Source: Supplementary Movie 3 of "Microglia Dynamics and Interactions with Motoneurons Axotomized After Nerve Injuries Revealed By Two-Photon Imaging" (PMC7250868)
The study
The authors cut the sciatic nerve on one side in adult CX3CR1-GFP mice, later prepare living 350 µm spinal cord slices, and film microglia in the ventral horn with a two-photon microscope, comparing the injured and uninjured sides.

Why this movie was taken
It shows microglia on the injured side, 3 days after the cut, near motoneurons whose axons were cut; a companion movie shows the uninjured side. GFP, shown in white, labels microglia; motoneurons are not visible. Three microglia are shown, one at the top and two below. Single panel, an Imaris 3D view of a volume about 25 µm deep inside a frame with a grid (grid spacing not stated). Volumes are about 1 min apart, for about 44 min. The printed clock runs from 0 to 43 s, so it appears to count frames rather than real time.

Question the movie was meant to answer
How do the cell bodies and processes of microglia on the injured side move and change shape over time, and do the cells differ from one another?

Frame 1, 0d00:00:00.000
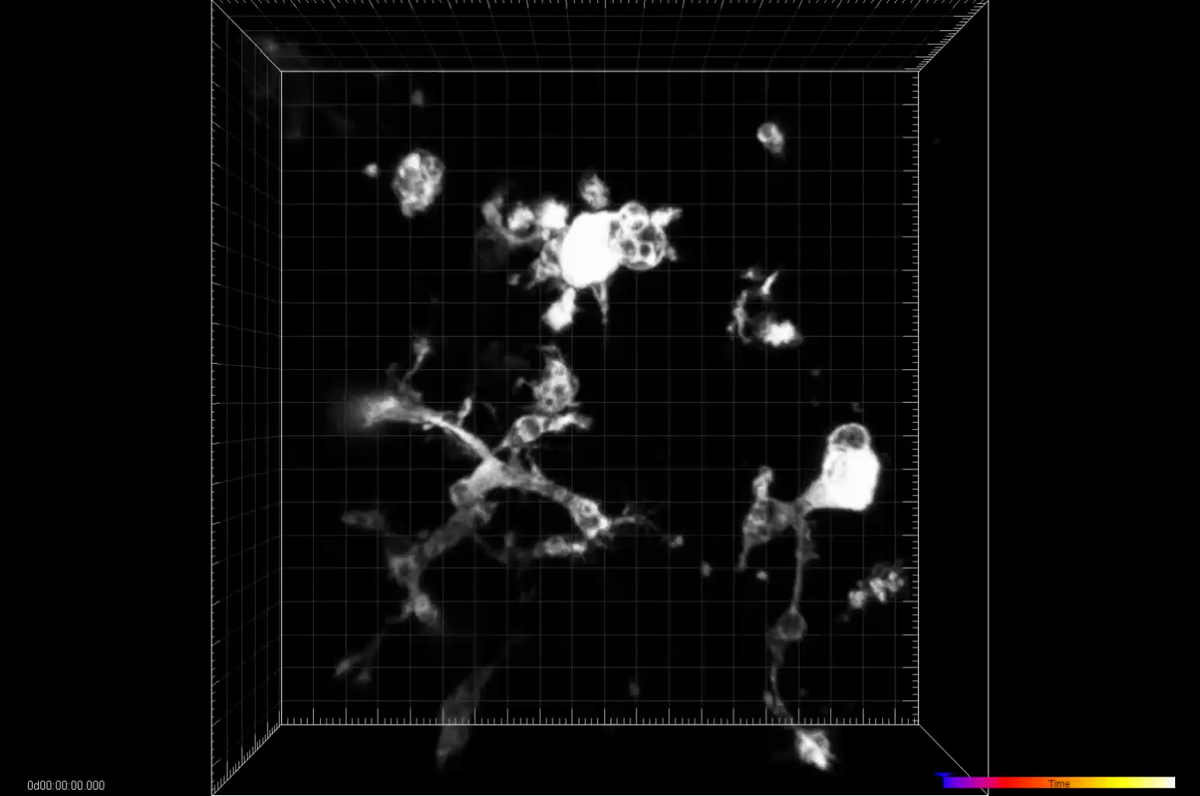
Microglia are the resident immune cells of the spinal cord. They normally keep a fairly stationary cell body and survey their surroundings by extending and retracting fine branches. Cutting the sciatic nerve injures motoneuron axons far away, yet the motoneurons' cell bodies in the ventral horn signal their distress locally. Other work implicates motoneuron-derived CSF1 in making nearby microglia proliferate, gather and wrap the injured neurons. The movie tests how that response, three days on, looks as behaviour: which cells move, which remodel, and whether they act alike.

The microglia already look activated, but not uniformly. The upper cell has a swollen, compact body with short, stubby processes, while the lower left cell keeps long, thick branches. The lower right cell is polarised, with a dense body and thin processes leading away from it on one side. In all three, GFP fills the cytoplasm but outlines round dark compartments, clustered beside the upper body and in branch swellings. These are probably vacuoles or phagosomes, although GFP cannot show their contents, and cupped processes around something unlabelled could look similar. Isolated GFP-positive pieces may be processes of cells mostly outside the volume. Slicing itself also provokes microglia, so the uninjured side is the essential comparison.

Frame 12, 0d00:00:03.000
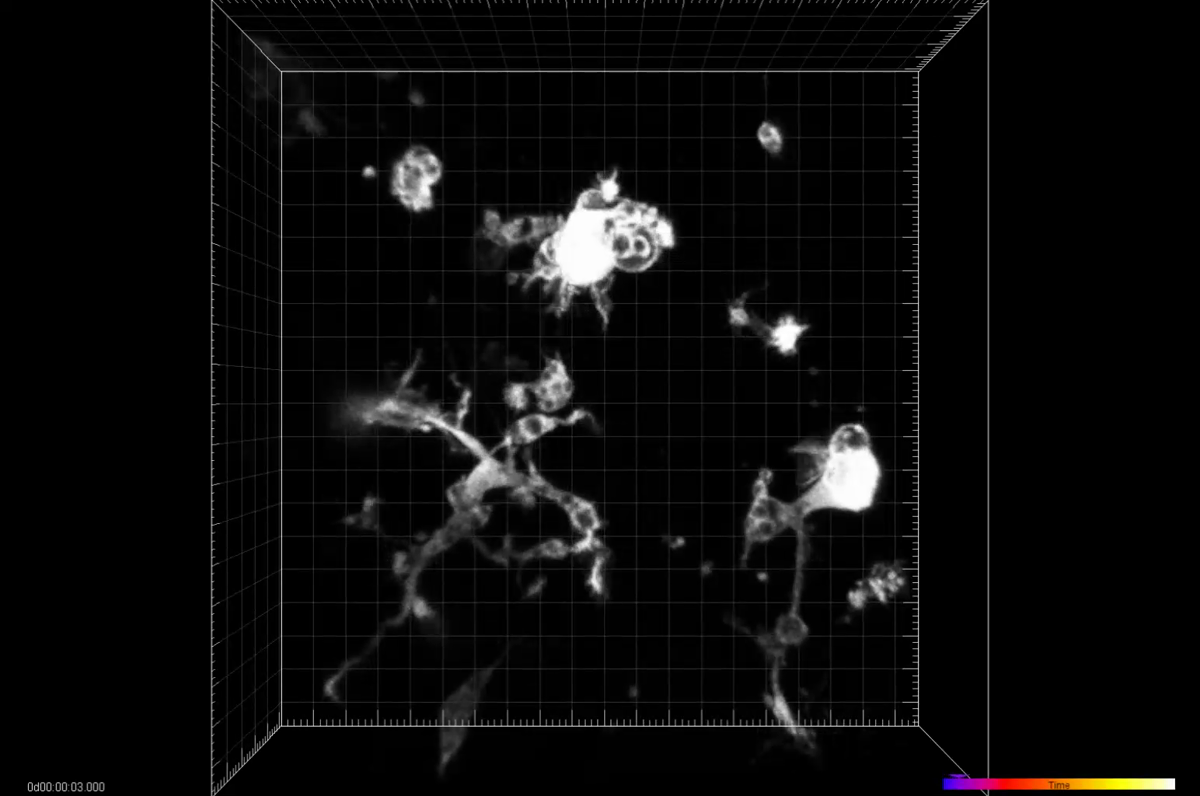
In roughly three real minutes the microglia rebuild their edges while their cell bodies stay put, so the activity so far is remodelling rather than migration. The upper cell is busiest: its thick lobe below the body gives way to several thin processes, while broad folds rise on the opposite side, curl over, and leave a rounded, GFP-poor compartment against the body. This speed fits actin-driven ruffling. The sequence suggests a cup closing, either a phagocytic cup or one that traps only fluid; in related work, microglia in the first week after nerve injury extend processes ending in phagocytic cups toward motoneurons (PMC9265514). Its older cluster keeps the same nested layout, a large ring around smaller ones, and the outer rim stands out more clearly. The rings could be phagosomes inside a larger one, or smaller ones lying above or below it.

The lower left cell redirects its growth: one branch loses the fine filaments at its tip and sends a thicker process out at a new angle, while another branch lengthens. The lower right cell keeps its polarised shape, but its distal tuft spreads and then narrows, and a thin veil emerges beside its body.

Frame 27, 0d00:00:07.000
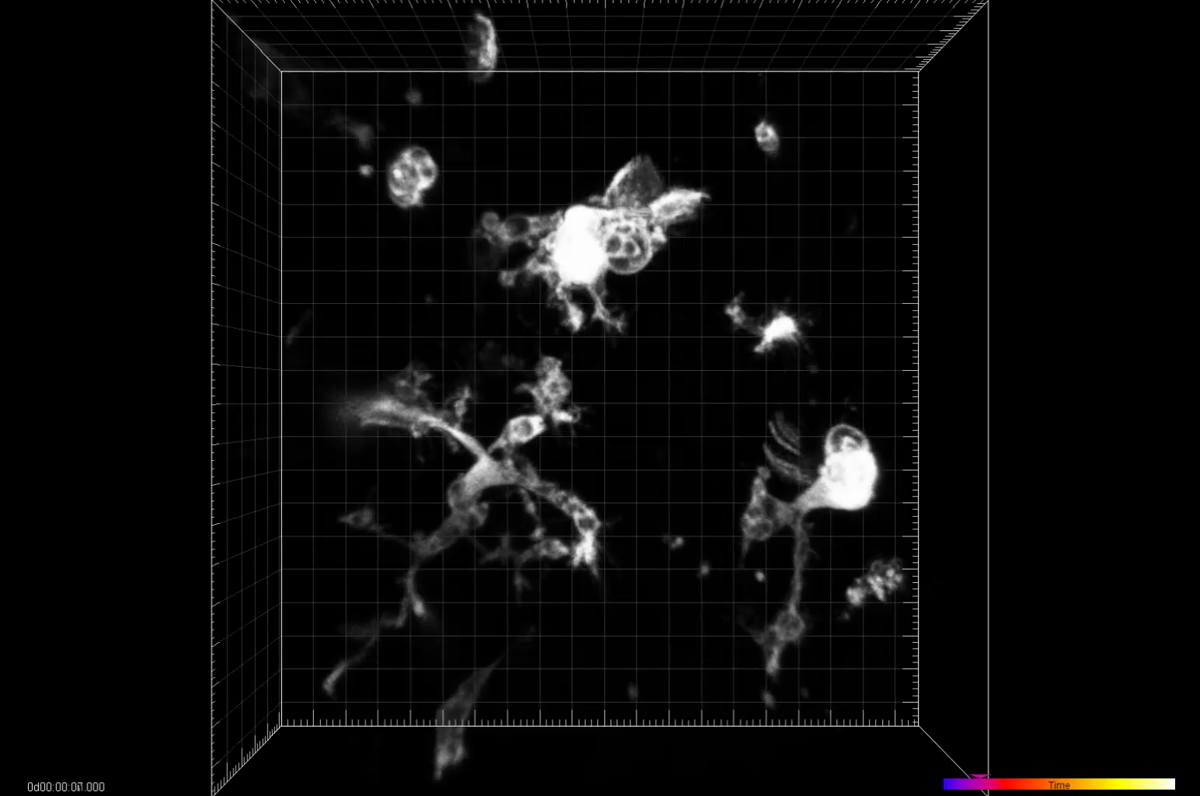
The two compact cells now put their effort into broad, short-lived membrane sheets, while all three cell bodies stay anchored. The upper cell pushes a blunt process out beyond its compartment cluster, balloons it into two thin-walled lobes, collapses them into ruffles, then spreads a new fan and a pointed process. The lower right cell's veil widens toward its neighbouring branch, crumples and withdraws; a second veil flares and vanishes at its apex, and new arcs appear at the first site. Those arcs may be one ruffle that moved while the volume was being scanned. Repeated bursts within minutes suggest local cycles of actin assembly, probably Rac-driven, sampling fluid or surfaces.

The earlier rounded compartment above the upper body is gone, so that fold may have reopened rather than sealed. The nested cluster and the lower right cell's cap persist, making them more stable structures. The lower left cell works instead at branch tips: one lengthens, then retracts into a bristling tuft. The lower right cell's distal process also shortens.

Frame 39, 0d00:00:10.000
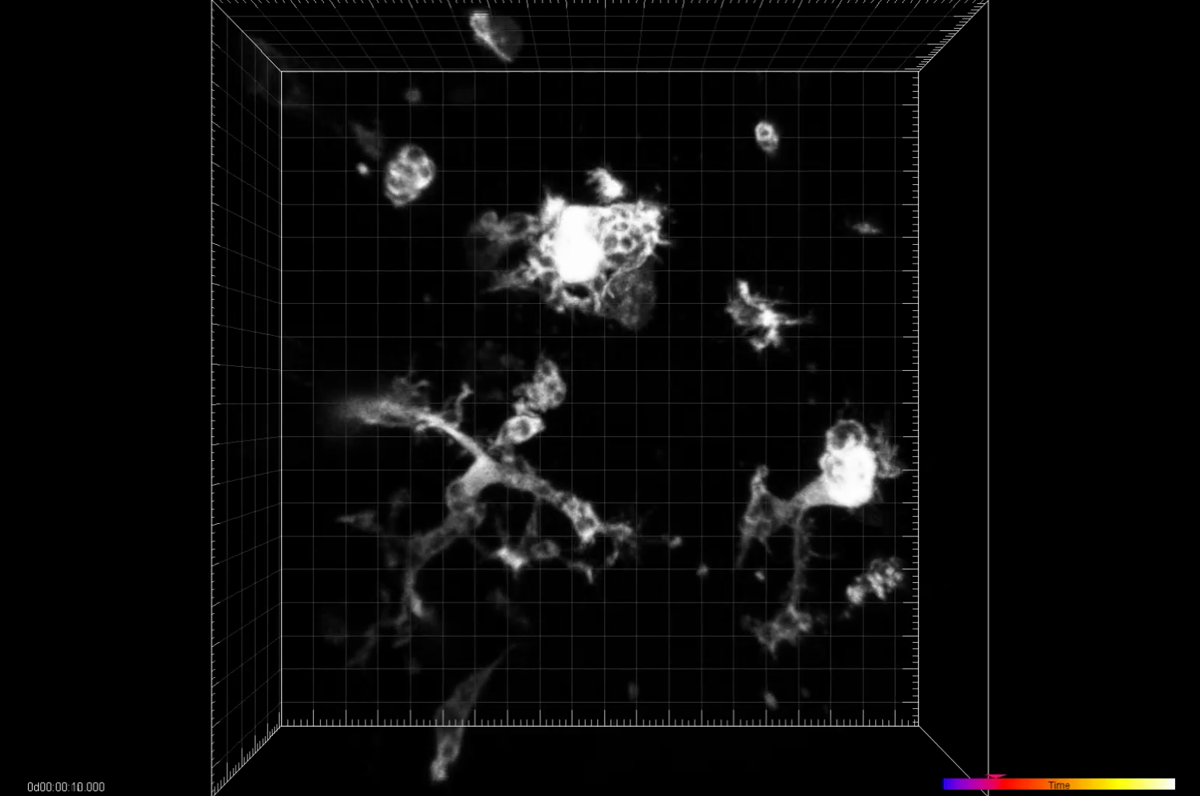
The compact microglia keep ruffling but move the activity to new sides of their bodies, so the protrusions do not hold one direction and the cells stay in place. The upper cell collapses its fan and pointed process into ruffles that arch over the compartment cluster, then leave it surrounded by a lacework of small GFP-poor spaces. This fits ruffles folding back and trapping fluid as macropinosomes, though overlapping folds could look the same. Meanwhile the thin processes beneath its body merge into a ruffled skirt, which spreads as a thin sheet beside the cluster.

The lower right cell loses its arcs quickly, as expected of a transient ruffle, and puts out a rounded, then frayed protrusion on the opposite side of its body. Its distal process shortens into a broader tuft. The lower left cell keeps its main branches: one tip sends out a side process with a briefly cupped end, while its longest lower process retracts or fades. Actin assembly is probably being switched on locally, at branch tips here but around the body in the compact cells.

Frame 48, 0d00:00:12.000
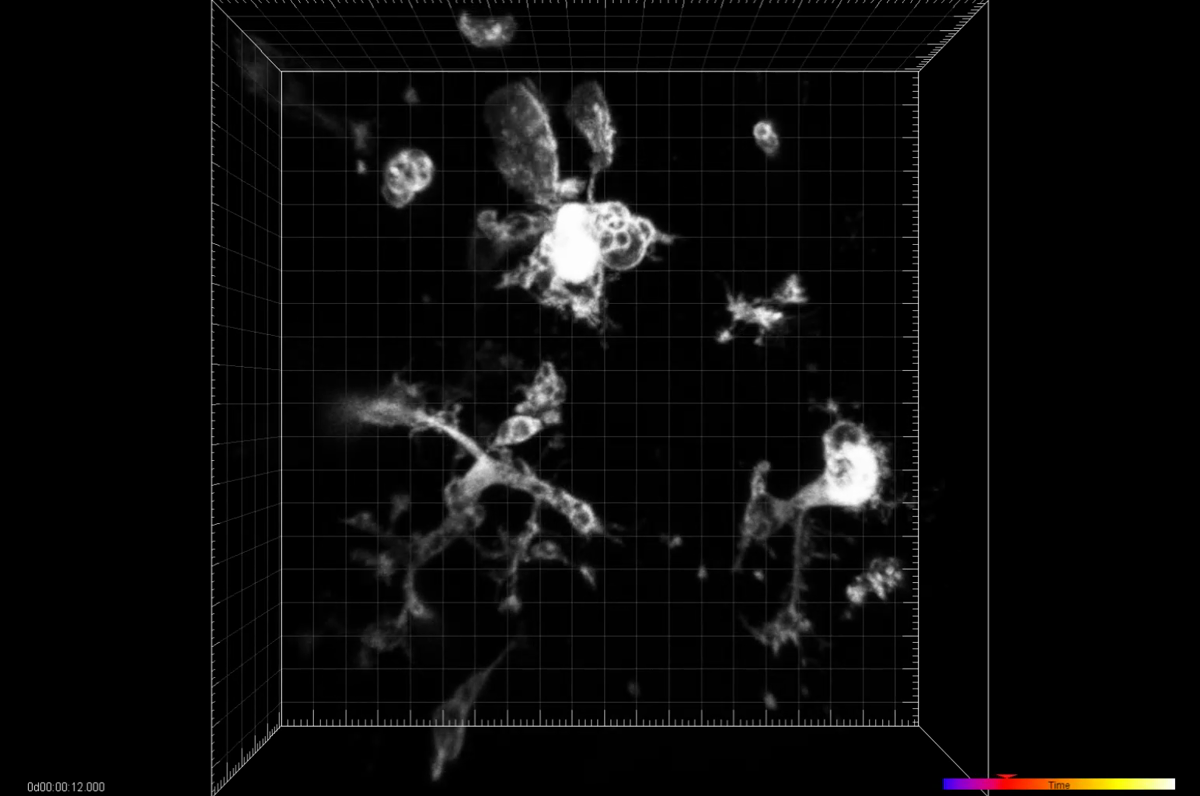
The upper microglion swings its protrusive effort to the far side of its body, launching two broad, thin lobes that in about two minutes reach well over a body length. They first appear as folded petals, then lengthen; one becomes a smooth sheet with a brighter margin, while the other is left on a narrow stalk. The early folds favour actin-driven lamellae, though pressure-driven blebbing could contribute. They may be spreading along an unlabelled surface.

Meanwhile the cell withdraws the sheet beside its compartment cluster, and the lacework clears to expose smooth-walled rings inside a larger one. Much of that lacework was therefore probably overlying ruffles rather than sealed macropinosomes, whereas the rings are durable.

The lower right cell pulls its side protrusion back to short frills, and a round GFP-poor spot opens in its body, perhaps a vacuole or a cup seen face-on. The lower left cell keeps its branches, but trims the side process at one tip and lengthens a thin branch below. All three bodies remain anchored.

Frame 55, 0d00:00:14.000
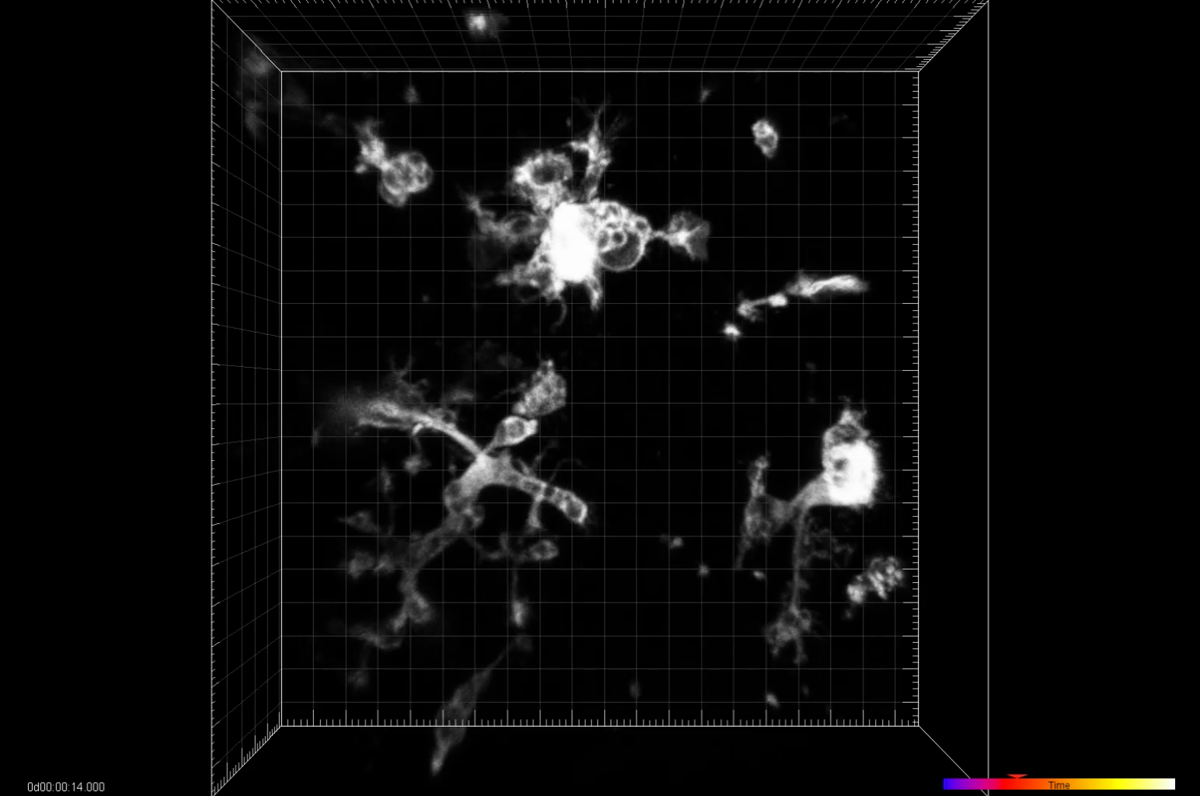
The upper microglion takes its two long lobes down about as fast as it built them, so they were brief probes, not the start of migration. The larger lobe bends sideways into a ridged, folded sheet, then shrinks to a thick-rimmed ring beside the body. This may be a cup trapping fluid or material, but an earlier one here disappeared. The stalked lobe first reaches a little farther, then collapses into a bristly process. The ridges and bristles favour an actin-supported sheet over a pressure-driven bleb; the bristles could be retraction fibres still stuck to a surface.

As these lobes withdraw, the cell trims its lower skirt and spreads a small stalked fan beyond the compartment cluster, which persists. The lobes and fan may compete for a shared pool of actin or membrane.

Nearby, a ragged isolated fragment stretches into a slender, beaded process, so it is motile and probably belongs to a cell mostly outside the volume. A small vacuolated GFP-positive body, compact until now, sprouts a knob and then a branched process, so it too is alive. The lower right cell draws its cap to a point, and its round body spot becomes better defined. The lower left cell blunts one branch tip while a thin lower branch ends in a knob.

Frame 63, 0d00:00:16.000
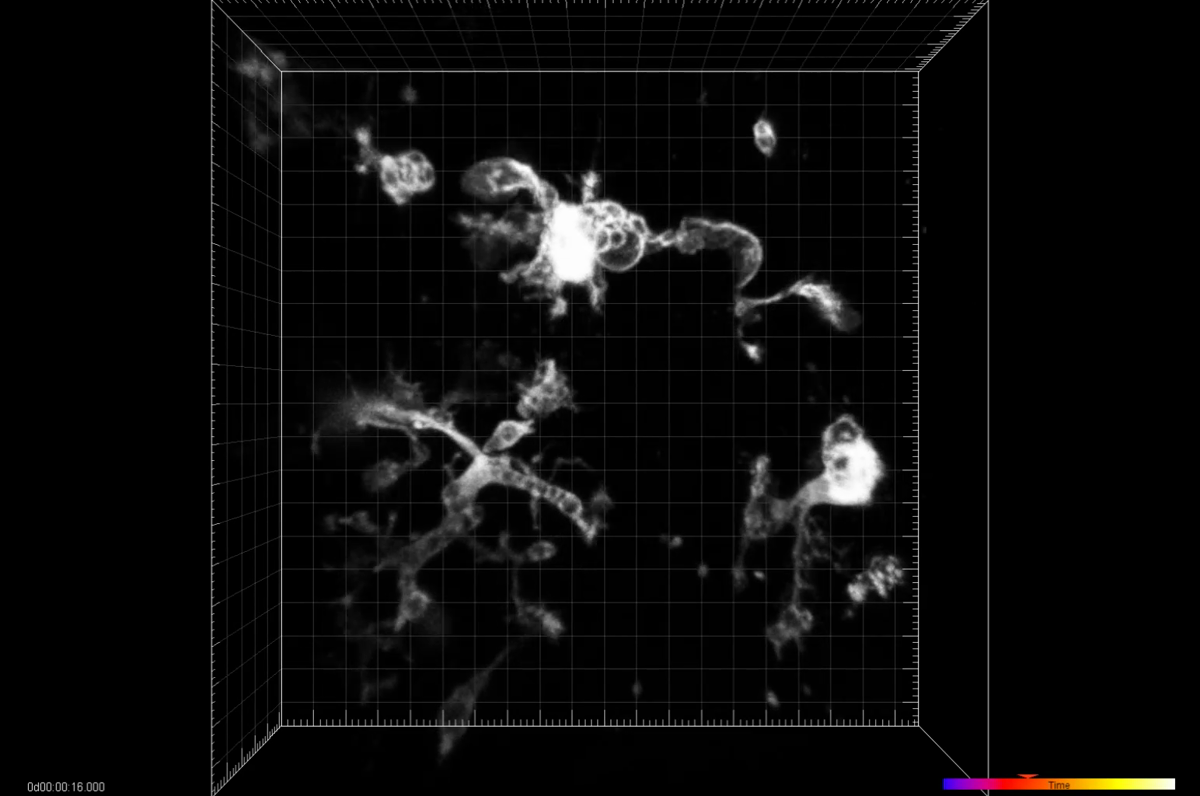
The upper microglion now protrudes from two sides at once, which weakens my suggestion that its lobes and fan compete for a limited pool of actin or membrane. Beyond the compartment cluster, its small fan lengthens into a thin lobe within about a minute, then into a long, curved sheet that appears to meet the beaded fragment. This could be contact with another microglion's process, an overlap in depth, or a thin connection to a fragment that belonged to this cell all along. The fragment's far end also gathers into a dense knot and respreads as a lobe.

On the opposite side, the thick-rimmed ring collapses into a bright spike, and a new curved lobe replaces it, so the ring was probably an open fold rather than a sealed cup. The nested cluster again persists.

The lower left cell is active at several branches. One tip extends past a row of round compartments, an upper branch sends out a side process with a swollen, spongy end, and on its lower branch a small bright-rimmed ring takes shape around an unlabelled space, possibly a phagocytic cup seen face-on. The lower right cell's cap rounds up again, and its body spot remains, favouring a vacuole.

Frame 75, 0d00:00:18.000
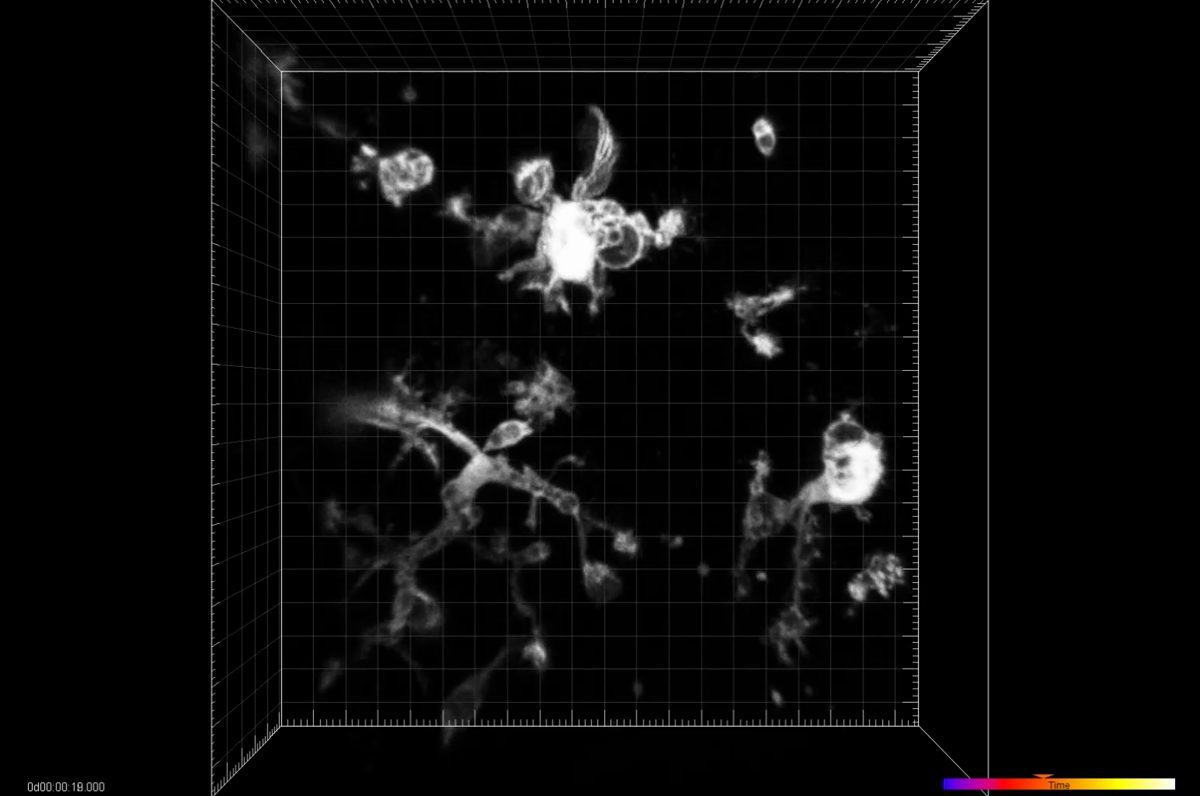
The upper microglion withdraws its curved sheet from the beaded fragment within about a minute, so this was a brief reach rather than a lasting contact. The sheet shortens to a hooked fan, then a bristly tip, then a knob beside the compartment cluster. The fragment stays behind and remodels its own ends, making my suggestion that it belonged to this cell less likely, though a link too thin to detect remains possible.

Elsewhere the same cell keeps cycling: its opposite lobe straightens and lengthens, crumples, and rounds into another thick-rimmed, possibly cup-like head. Between these sites, a small stub opens into a ribbed fan and then a long, curved blade. The ribs are probably actin bundles or membrane pleats, again favouring actin-driven growth over blebbing.

The lower left cell forks one branch tip into two slender processes with swollen ends. On its lower branch the small ring widens into an open, C-shaped arm with one bright edge curving around an unlabelled space. This is a good candidate for a phagocytic cup, although its target cannot be seen. The lower right cell mainly opens its cap around a larger GFP-poor space.

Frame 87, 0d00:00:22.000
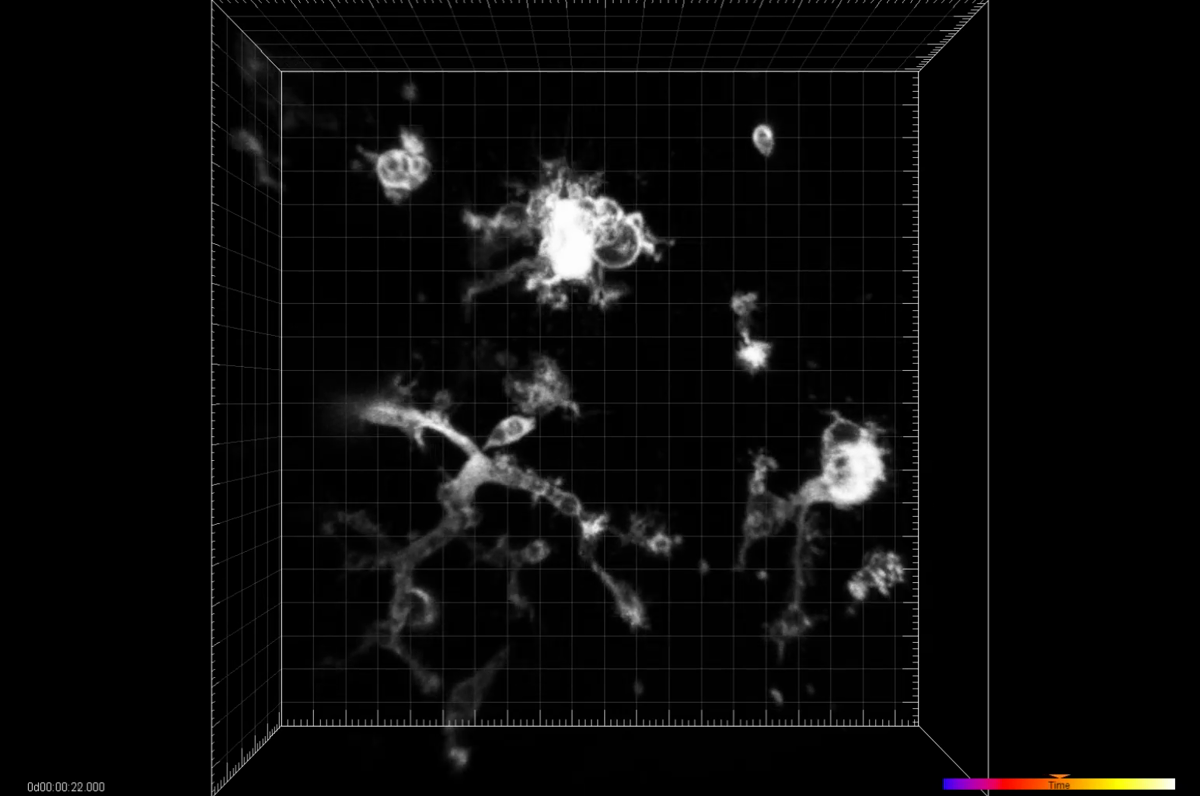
The upper microglion now retracts on several fronts at once, leaving its body wrapped in ruffles and bristles. Its ribbed blade shortens to a rounded lobe within about a minute, then crumples and is gone about two minutes later. The neighbouring cup-like head collapses into a bright knot and frays, so it too was probably a fold rather than a lasting compartment. The knob beyond the nested cluster also shrinks, but a new slender process grows from the opposite lower flank, which argues against a cell-wide shutdown of protrusion. The large ring persists, while its remaining inner ring becomes harder to make out.

The isolated fragment behaves much like the upper cell: one arm lengthens into a folded ribbon and then collapses into a bright, spiky knot within about a minute, so fast remodelling is not confined to that cell.

The lower left cell drives one forked tip outward as an elongated, hollow-looking lobe, then narrows it while keeping most of the gained reach. A bright knot forms at the fork, and another thin branch retracts. Its C-shaped cup holds its form through this interval, unlike the upper cell's short-lived folds. The lower right cell mainly frays its cap margin. All three bodies remain anchored.

